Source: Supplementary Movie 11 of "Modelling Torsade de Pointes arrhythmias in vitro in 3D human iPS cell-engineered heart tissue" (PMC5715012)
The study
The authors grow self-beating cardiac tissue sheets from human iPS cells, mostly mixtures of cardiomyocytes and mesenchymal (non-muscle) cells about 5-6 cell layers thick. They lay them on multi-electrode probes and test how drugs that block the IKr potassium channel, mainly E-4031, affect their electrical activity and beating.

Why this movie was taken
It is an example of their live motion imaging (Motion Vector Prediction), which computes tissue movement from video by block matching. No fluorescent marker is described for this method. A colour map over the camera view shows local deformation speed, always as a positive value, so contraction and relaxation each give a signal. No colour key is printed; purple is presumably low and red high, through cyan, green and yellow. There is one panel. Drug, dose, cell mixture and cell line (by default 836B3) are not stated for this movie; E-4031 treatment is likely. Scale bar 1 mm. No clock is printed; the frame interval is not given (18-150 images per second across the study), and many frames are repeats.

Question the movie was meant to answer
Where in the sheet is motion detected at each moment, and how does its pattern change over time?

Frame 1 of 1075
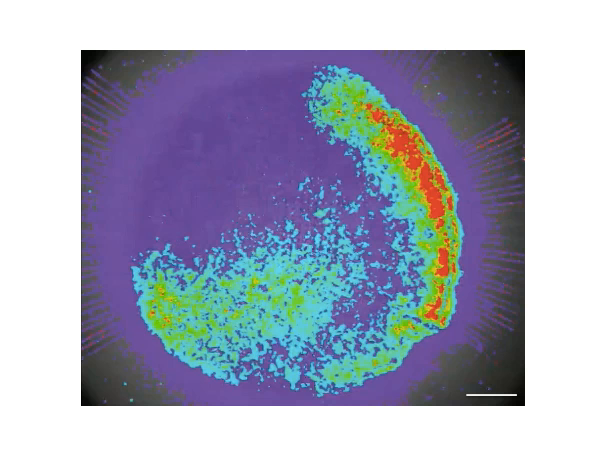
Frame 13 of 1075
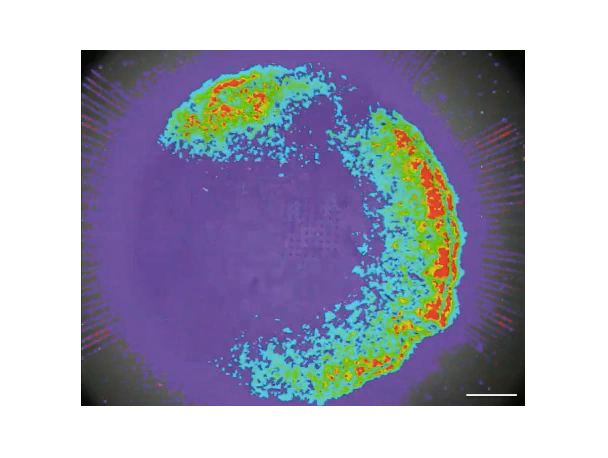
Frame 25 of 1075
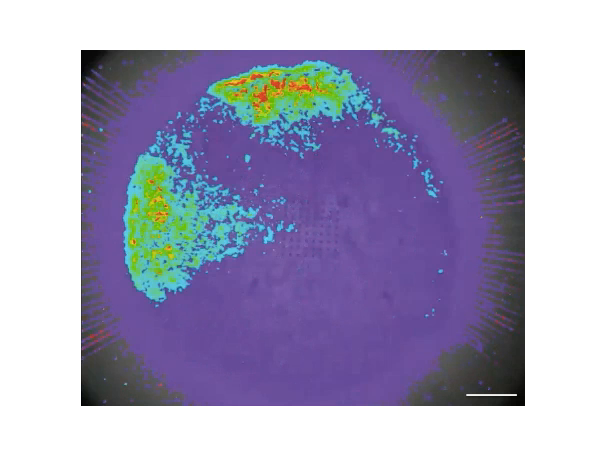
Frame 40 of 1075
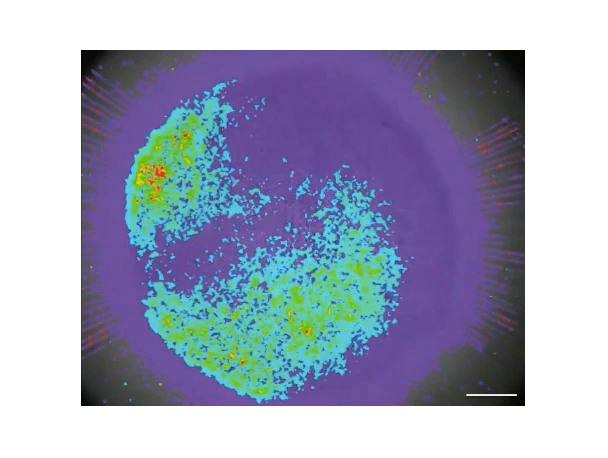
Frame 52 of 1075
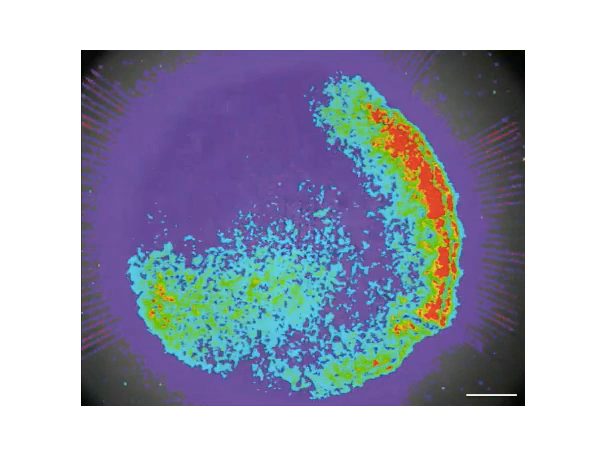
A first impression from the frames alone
Most of each front may die on the far flank, leaving only a narrow upper corridor to carry the rotation. Seen: the front crosses the lower interior as a broad fan (frames 40, 154, 737, 1013). It then meets the far flank almost broadside, so a very long stretch of margin moves within a few frames (52, 748, 967, 1075). Only its upper end continues, as a compact band between the pivot and the upper margin (62, 645, 829, 921). By eye, that corridor is roughly 2 mm wide from the drawn core to the margin. Travel from the upper margin to the opposite flank takes much more of the 54-frame turn. Established: a wave ends at an inexcitable boundary, and re-entry depends on the segment that can carry on. Inference: the off-centre pivot makes the upper corridor the critical isthmus. The very high apparent speed of activation along the far flank would then be geometric, not fast conduction. Near-simultaneous marginal motion may also help make that flank the speed peak.

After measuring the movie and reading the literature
Off-centre heart spiral dies along its far edge
In one lab-grown heart sheet, over about 13 turns, the rotating beat lost about three quarters of its front at the far edge and carried on through a short strip beside its pivot, much as a constant-speed wave with an off-centre pivot should.

Two tests the claim needs could not be run: cutting the corridor, and mapping voltage and motion in the same sheet. Cause and 'critical isthmus' therefore stay inference. What follows is one sheet, about 13 turns, plus one partly clipped voltage movie.

Seen: the sheet carries one counterclockwise spiral. Each turn gives a front and, about 18 frames later everywhere, a tail. I folded the movie on its 54.45-frame period, omitted the frozen annotated stretch, and took onset after each pixel's longest silence as front arrival. The two halves agree. The front is over 6 mm long in the lower interior, falls to 1.5 mm within six to nine frames at the right margin, and goes on as a 1.5-2.4 mm band round the top. Six millimetres of margin activates in 11% of a turn, over three times the median. The first reader's observation holds, though the narrow sector spans 30-120 degrees.

Geometry explains most of it. A constant-speed wave turning round an off-centre disc in the measured outline reproduces the front collapse and margin sweep at a fitted core of 1.4 mm (rms 1.75 frames). Centre the pivot and the effect vanishes. Movie 9, another sheet in voltage dye, also has an off-centre pivot, and its front falls from 6.4 to 1.3 mm, though part may leave the field.

Against this: the fitted core is larger than the silent patch (about 0.9 mm equivalent radius), where the fit is poor (4.8 frames); radii with the lowest rms make the front too short; conduction near the core is slower than uniform; the left rim leads the model by up to 3.5 frames. And the outermost 0.5-1 mm of the right flank moves almost at once, locally above 1 mm/frame against a median of 0.20. In that thin strip the reader's own refuting sign is met; in the inner flank it is not. I suspect mechanical pulling, since contraction order can depart from excitation order in such sheets, but edge electrotonus, smoothing and saturation remain, and Movie 9 cannot decide because its right side ends at the field edge.

A single rotor must cross every line from core to margin, so calling the shortest one critical adds little; its rim speed is ordinary, and its low inner speed is shared around the core.

The source paper names wavefront and wavetail here but, in what I read, measures none of this; Supplementary Figs 7-9 were not viewed as images. Core-to-boundary termination is published. This is an instructive case of known behaviour, of modest interest.

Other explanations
1. Truly fast conduction over the far flank: about 7%. For: near-simultaneous rim, locally >1 mm/frame. Against: limited to the outer 0.5-1 mm; inner flank is 0.10-0.19 mm/frame; the geometric model already sweeps 6.1 mm of margin in 6 frames.
2. For the thin fast rim only: a free margin pulled mechanically as a unit, about 45%. For: the signal is motion, strongest there; the left rim also leads the model; contraction order need not follow excitation in hiPSC sheets. Against or weak: Movie 9 voltage shows no raised rim speed on its right side (4.2-4.5 rim, 5.0-5.4 inner mm/turn), but that side is clipped at the field edge, and its left and lower sides do show rim above inner (for example 5.6 against 3.0). So voltage does not settle it.
3. For the rim only: electrical speeding at a sealed edge, about 25% (established cable theory). The rest: smoothing, repeated frames (step about 2), colour saturation.
4. A specially slow upper isthmus: about 8%. Rim speed there equals or exceeds the median; inner speed is low (0.12-0.16), but so it is all round the core (0.10-0.18 from 330 through 210 deg).
5. Excited tissue below the motion threshold inside the silent core: cannot be excluded, so true corridor width is uncertain.
6. Simultaneous rim motion causing the flank's speed peak: not tested.

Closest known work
Nearest opened: PMC6195347 (keyword passages): spiral cores in rat atrial monolayers dragged to an unexcitable boundary terminate. Same: core-to-boundary distance is what stands between rotation and termination. Different: optogenetic dragging, no front-length or margin-timing measurement.
PMC7511828 (opened by keyword): field potential and motion vectors in hiPSC-CM sheets; contraction order need not follow excitation, passive stretch suggested. Different: small field, no re-entry.
PMC12149188 (abstract only): an ablation line joining the two critical boundaries terminates re-entrant atrial tachycardia: the general rule behind the corridor claim.
PMC5715012 (source, opened): same movie, no such measurement found.
Left as new: only the numbers for this one sheet (front collapse, margin sweep) and the unexplained thin fast rim.

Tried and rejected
Folding both segments at one period without realignment (aliased). Movies 7 and 8 as repeats (sampling, held frames). Eikonal cores of 0.9 and 1.2 mm (rms 4.8 and 2.5 frames). My earlier use of Movie 9's right rim as evidence for a mechanical rim is withdrawn as weak: that edge is the field edge. Conversion to mm/s: no clock. Unread: PMC4828663 (search hit).

